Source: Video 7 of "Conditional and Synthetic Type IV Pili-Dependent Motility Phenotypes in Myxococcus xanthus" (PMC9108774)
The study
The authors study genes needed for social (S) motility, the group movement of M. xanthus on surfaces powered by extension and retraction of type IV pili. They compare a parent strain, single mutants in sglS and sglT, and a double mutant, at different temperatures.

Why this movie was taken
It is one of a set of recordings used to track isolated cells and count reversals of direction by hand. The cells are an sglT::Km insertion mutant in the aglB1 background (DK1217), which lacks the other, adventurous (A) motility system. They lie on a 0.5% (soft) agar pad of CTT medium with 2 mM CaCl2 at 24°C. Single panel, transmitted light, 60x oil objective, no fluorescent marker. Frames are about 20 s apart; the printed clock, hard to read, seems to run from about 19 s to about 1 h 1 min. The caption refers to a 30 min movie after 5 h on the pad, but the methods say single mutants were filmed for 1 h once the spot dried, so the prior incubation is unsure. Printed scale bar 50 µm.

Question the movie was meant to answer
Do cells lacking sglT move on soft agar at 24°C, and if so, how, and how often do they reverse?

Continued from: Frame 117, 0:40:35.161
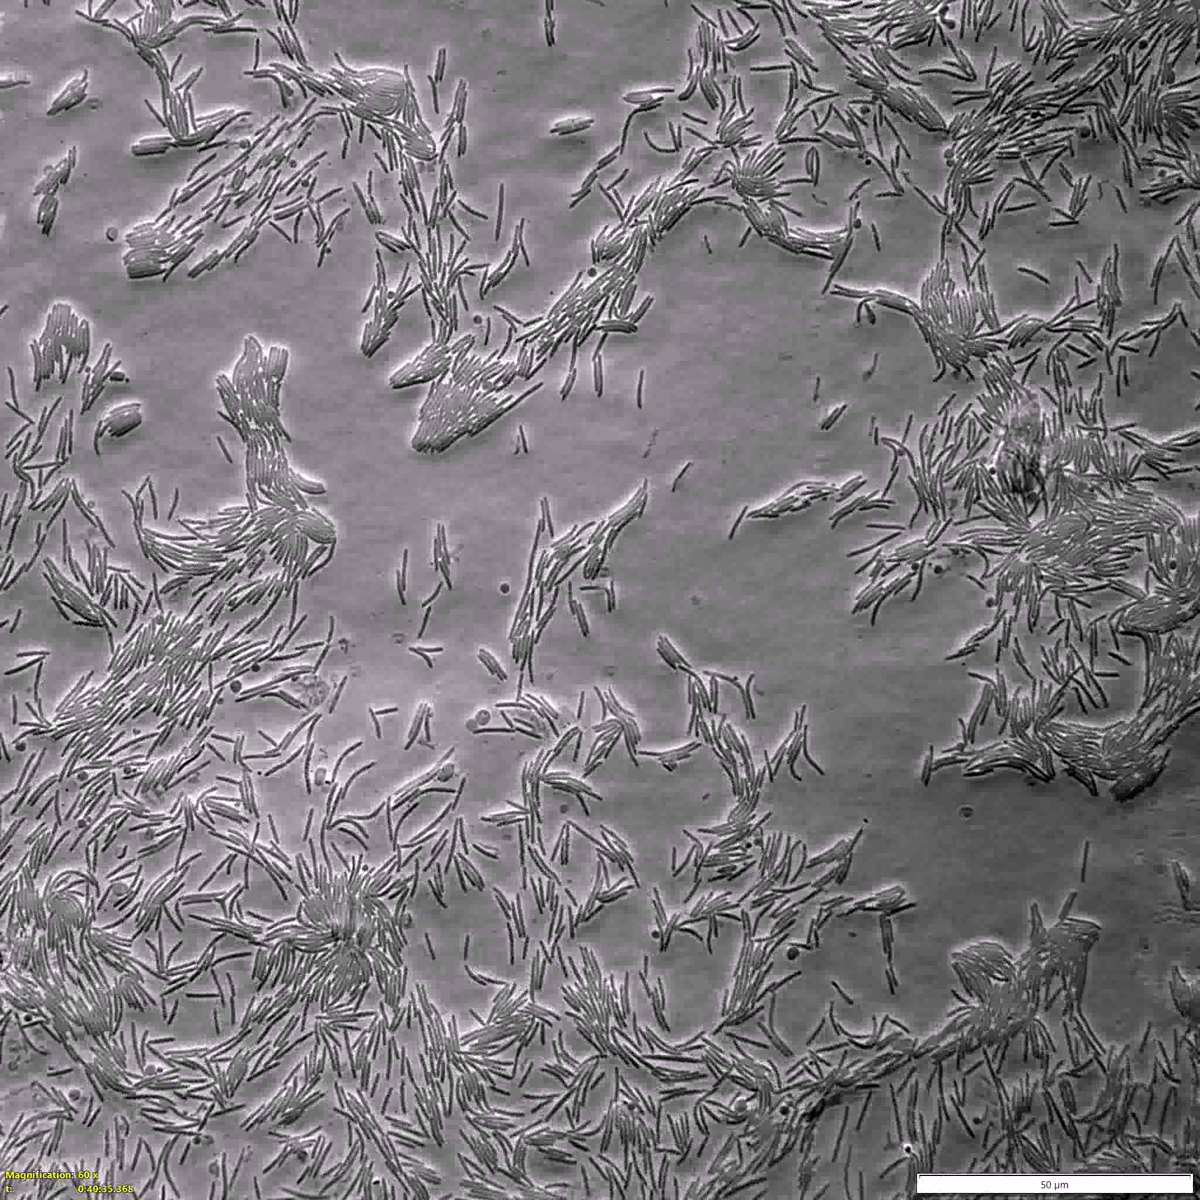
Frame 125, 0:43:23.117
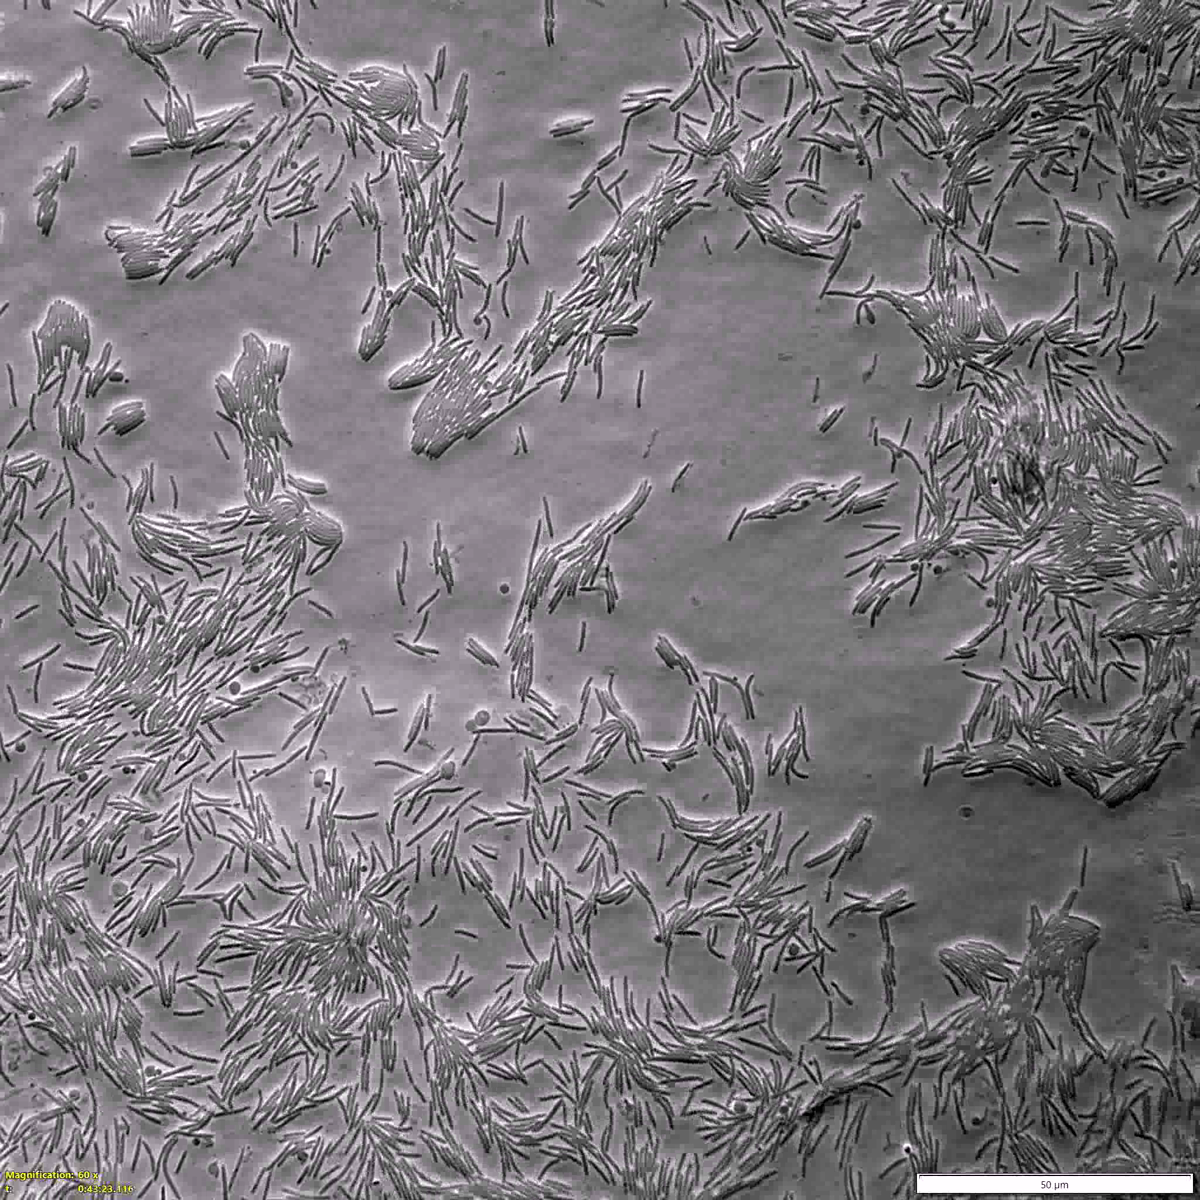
The sglT mutant cells pull the hub into a more star-shaped cluster, regathering what had just loosened. Over about 2.8 min its members line up into a broad arm on one flank and a narrow spike above. Below, scattered cells pack into a new dense bundle in roughly the second half. Cells seem to converge on shared contacts and then slide along one another, probably through pilus retraction against neighbours or their exopolysaccharide.

The diagonal raft beneath the tall raft spreads back toward the knot, so the link that had been thinning is restored. In the network below the central island, one stream parts from the cells beneath it, which form a curved band, while a short hanging file lengthens across a gap to near the lower stream. Some of these cells may be towed.

The tall raft's tip and well-isolated clusters hold position, and lone pairs only pivot slightly. Beside the hub, one cell crosses an open hole by more than 6 µm in about 2 min and has begun to back up by the end. Local exchange still brings little net advance for the groups as a whole.

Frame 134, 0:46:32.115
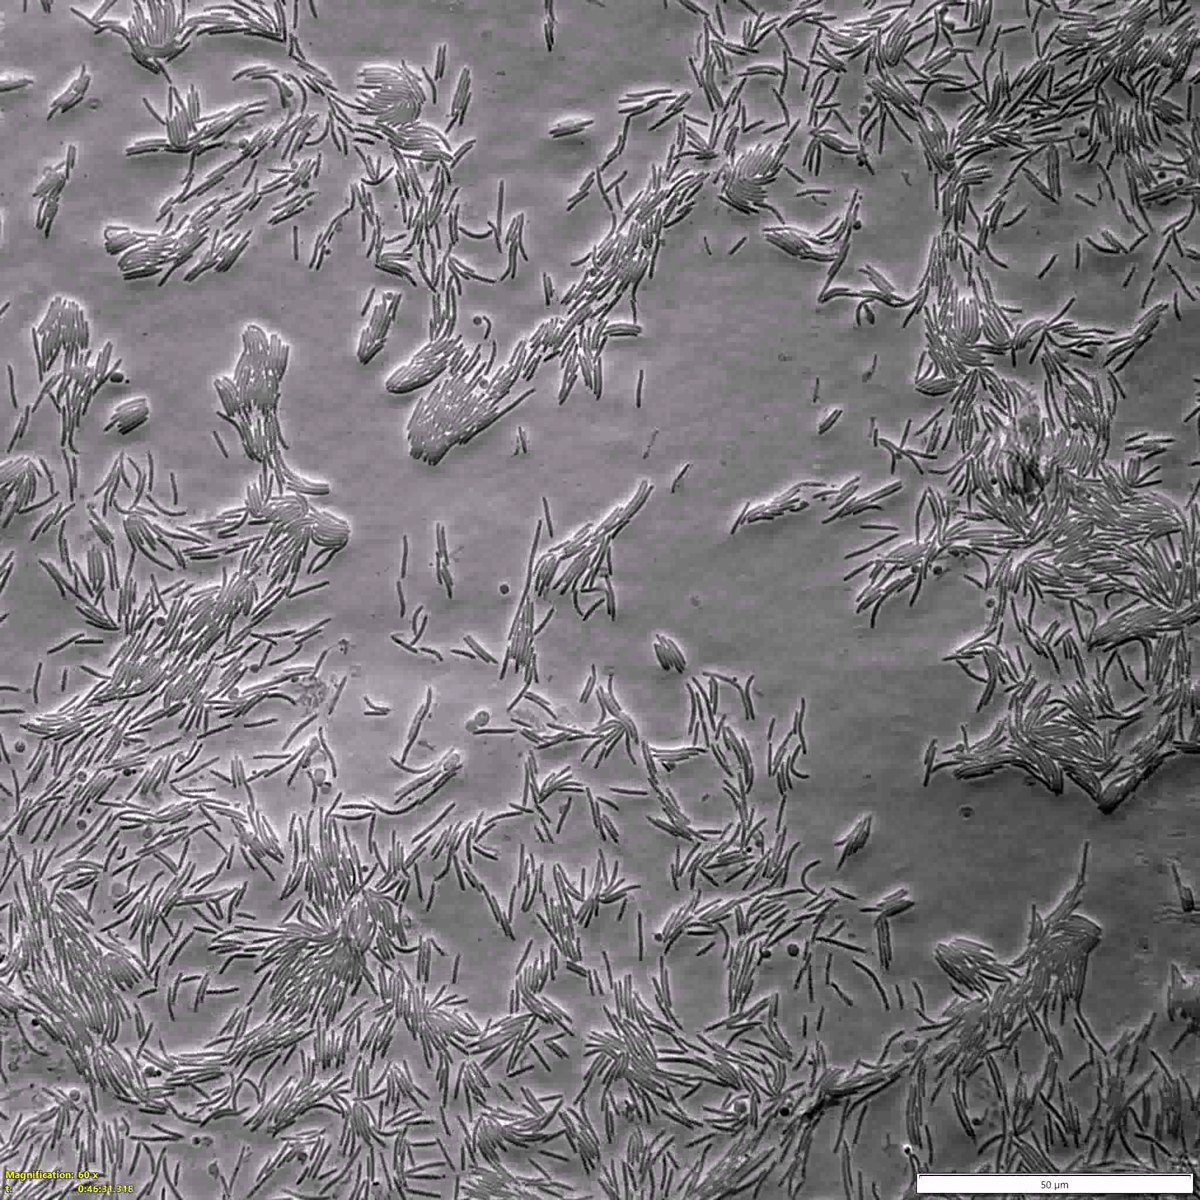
The sglT mutant cells are breaking contacts around group edges, leaving small clusters stranded. Over about 3 min, the bundle hanging from an upper raft separates from its file, the plug of cells beneath the central island loses its link to the network, and the bundle beyond the upper fan parts from it. Each stranded cluster then stays close to where it was cut off. This suggests that neighbours moved away or stopped pulling, and that a cluster needs outside partners to move.

The hub persists while its arms turn over: its broad side arm shortens and splays downward, parallel cells pack along its upper flank, and an arc of cells assembles beside it late on. The short hanging file that had lengthened across the gap shrinks to a stub, so that link was temporary too.

On open agar, a side-by-side pair slides into a longer, staggered line and a V-shaped pair folds, which fits pulling between partners, though neither travels far. Between the central island and the network, a single cell creeps almost 3 µm one way, then goes back along the same axis by about 8 µm in 2 min. It touches no other cell for much of that run, so visible contact is not required, but a partner within pilus reach may be.

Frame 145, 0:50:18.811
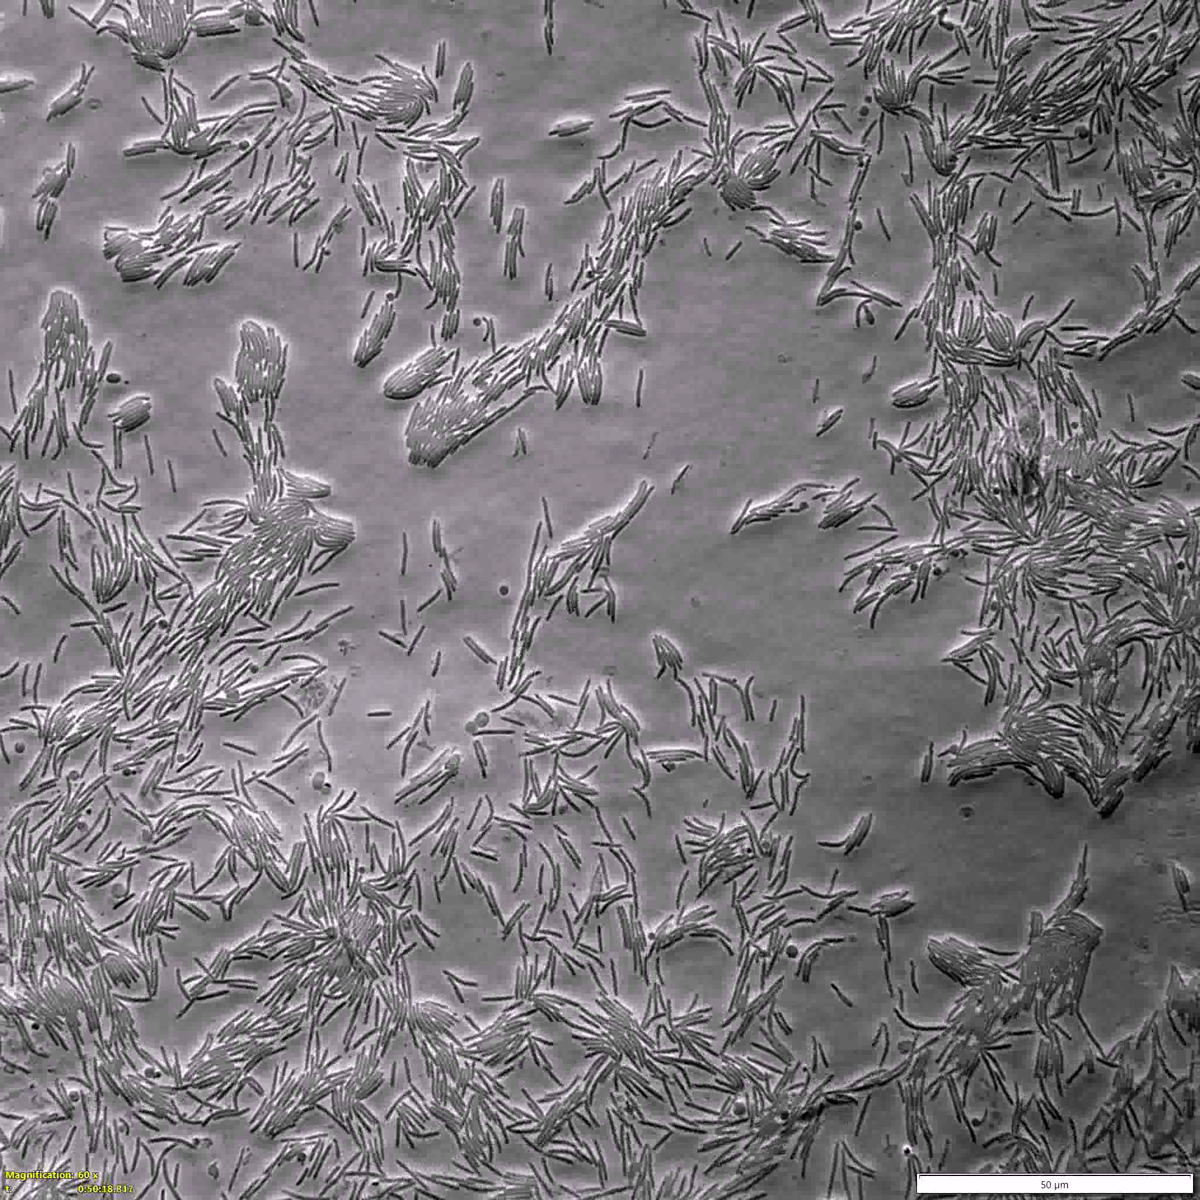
The *sglT* mutant cells draw their hub down to a smaller radiating core while building a stream beside it. Over about 3.8 min, the arc that had begun at the hub's flank lengthens, mainly in the first half, then thickens as cells pack side by side. The hub's lower brush thins mostly late on, and cells bundle more tightly below it. Cells probably leave one set of pilus contacts and join another, though which cells went where cannot be traced.

Across the gap, the opposite network leaves a compact cluster stranded at its margin, while cells inside splay into a star and others align into a long curved stream. The rounded fan in the upper group stretches into a tapered one. The plug cut off beneath the central island comes close to network cells again without itself moving much, so its neighbours probably did the travelling.

Most isolated cells and clusters stay put or only pivot. Above the hub, a cell noses almost 4 µm down to the edge of the crowd and then backs out by about the same distance, all within about 3 min. That fits a reversal after contact, though a pull from behind could do the same.

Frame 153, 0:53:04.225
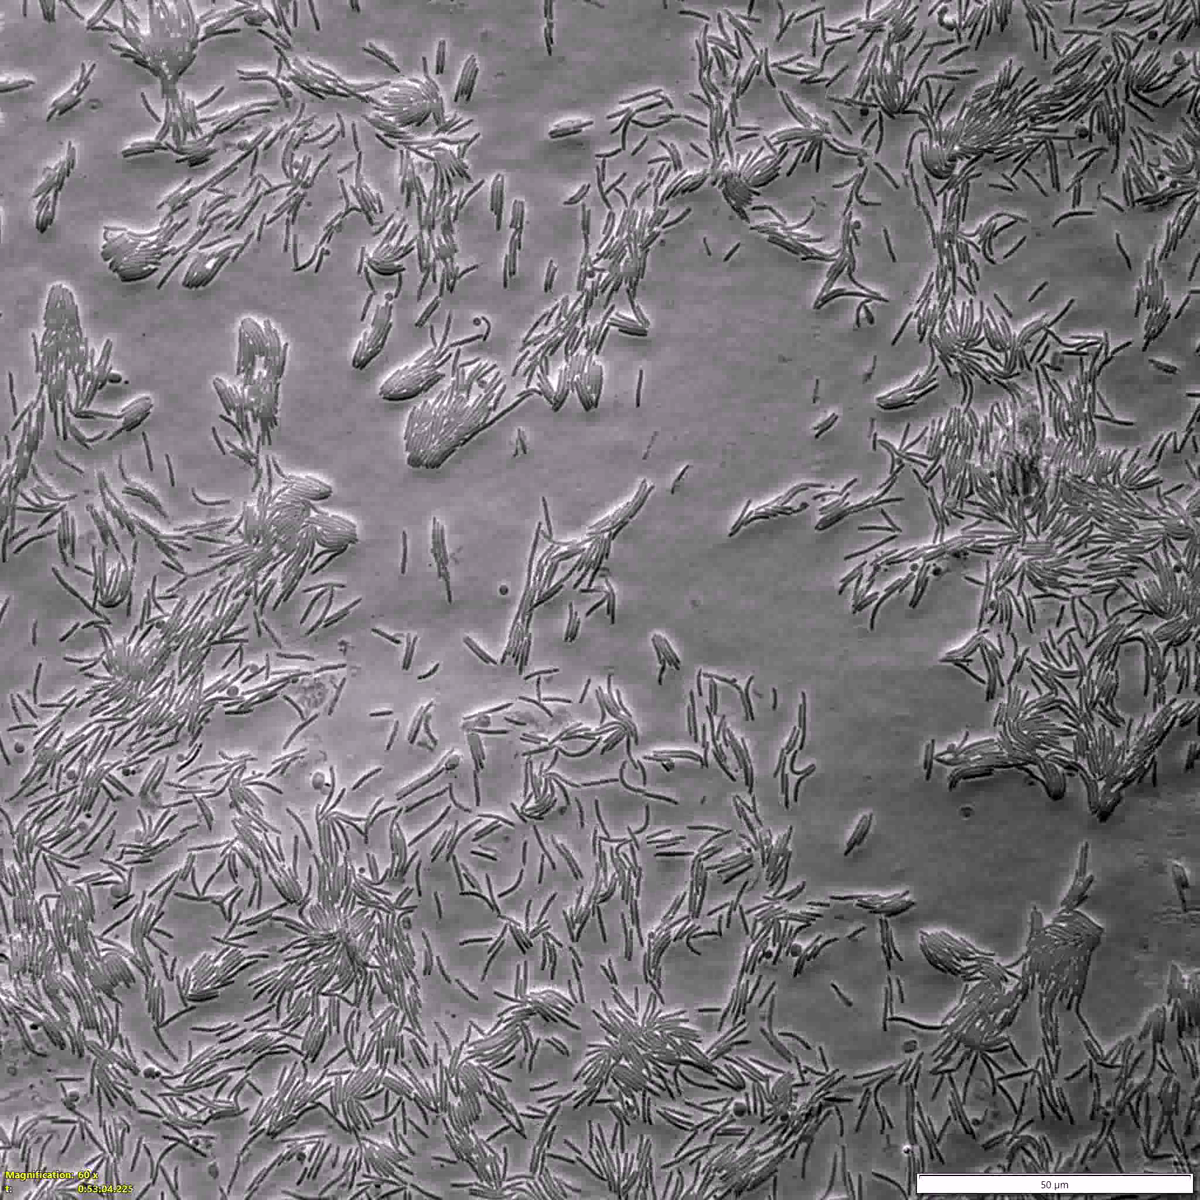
The *sglT* mutant cells are regrouping into radiating clusters as their streams come apart. Over about 2.8 min, the dense stream low in the hub's network turns into a second star, and a smaller fan forms within the diagonal raft beneath the tall raft. Cells in a star point one pole inward, so pili at those poles probably pull on a shared focus of neighbours or exopolysaccharide, though neither can be seen.

The arc beside the hub, built only minutes earlier, largely dissolves. The hub keeps its core, but its side arm breaks, stranding a short bundle. The long diagonal raft loosens mid-length, mainly late, leaving its blunt tip almost detached and hardly displaced.

Several compact clusters meanwhile regain links: cells string between the open-agar cluster and the opposite network, and a rounded cluster rejoins the raft beside it. Stranding is therefore reversible. Most truly isolated cells stay put. In a gap at the edge of the upper-flank raft, a short cell runs about 8 µm, pauses and has begun to back up by the end, so single cells near a group still switch direction.

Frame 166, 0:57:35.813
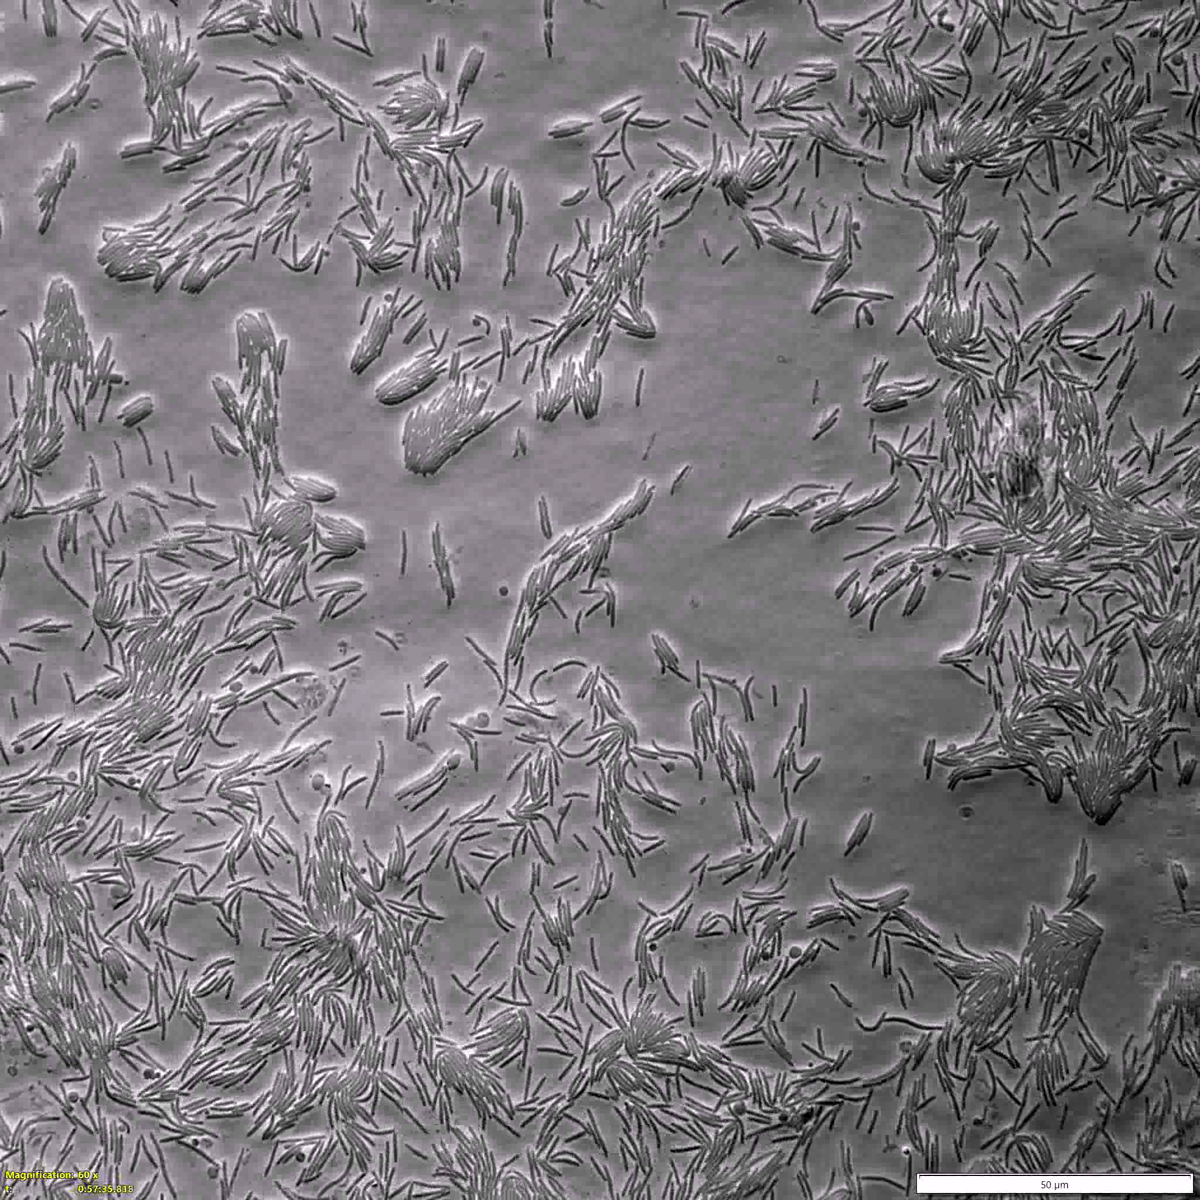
The *sglT* mutant cells are drawing some packed clusters out into streams while their stars persist. Over about 4.5 min, the fan in the diagonal raft first packs into a denser patch, then, mainly in the second half, loosens into elongated bundles. The second star instead spreads more rays outward on its upper side during the first half and still radiates at the end, though with fewer free rays. The older hub keeps its core while cells gather above it into a tapered plume. A shared focus can therefore outlast the cells' arrangement around it.

Across the gap, a blunt fan at the network's edge unpacks and strings out into an arched stream that joins the finger-like cluster, while the broad block behind it holds position. The central island's arms merge into one curved stream, whose lower end reaches the network. The rounded cluster beside the upper-flank raft is stranded again and barely moves. Uncoordinated pilus pulling on changing partners probably explains this, with some towing.

Well-isolated cells remain nearly in place. Single cells near groups do turn back: in a clearing of the opposite network one goes back about 4 µm the way it came within about a minute, and another above the hub retreats after a 4 µm run.

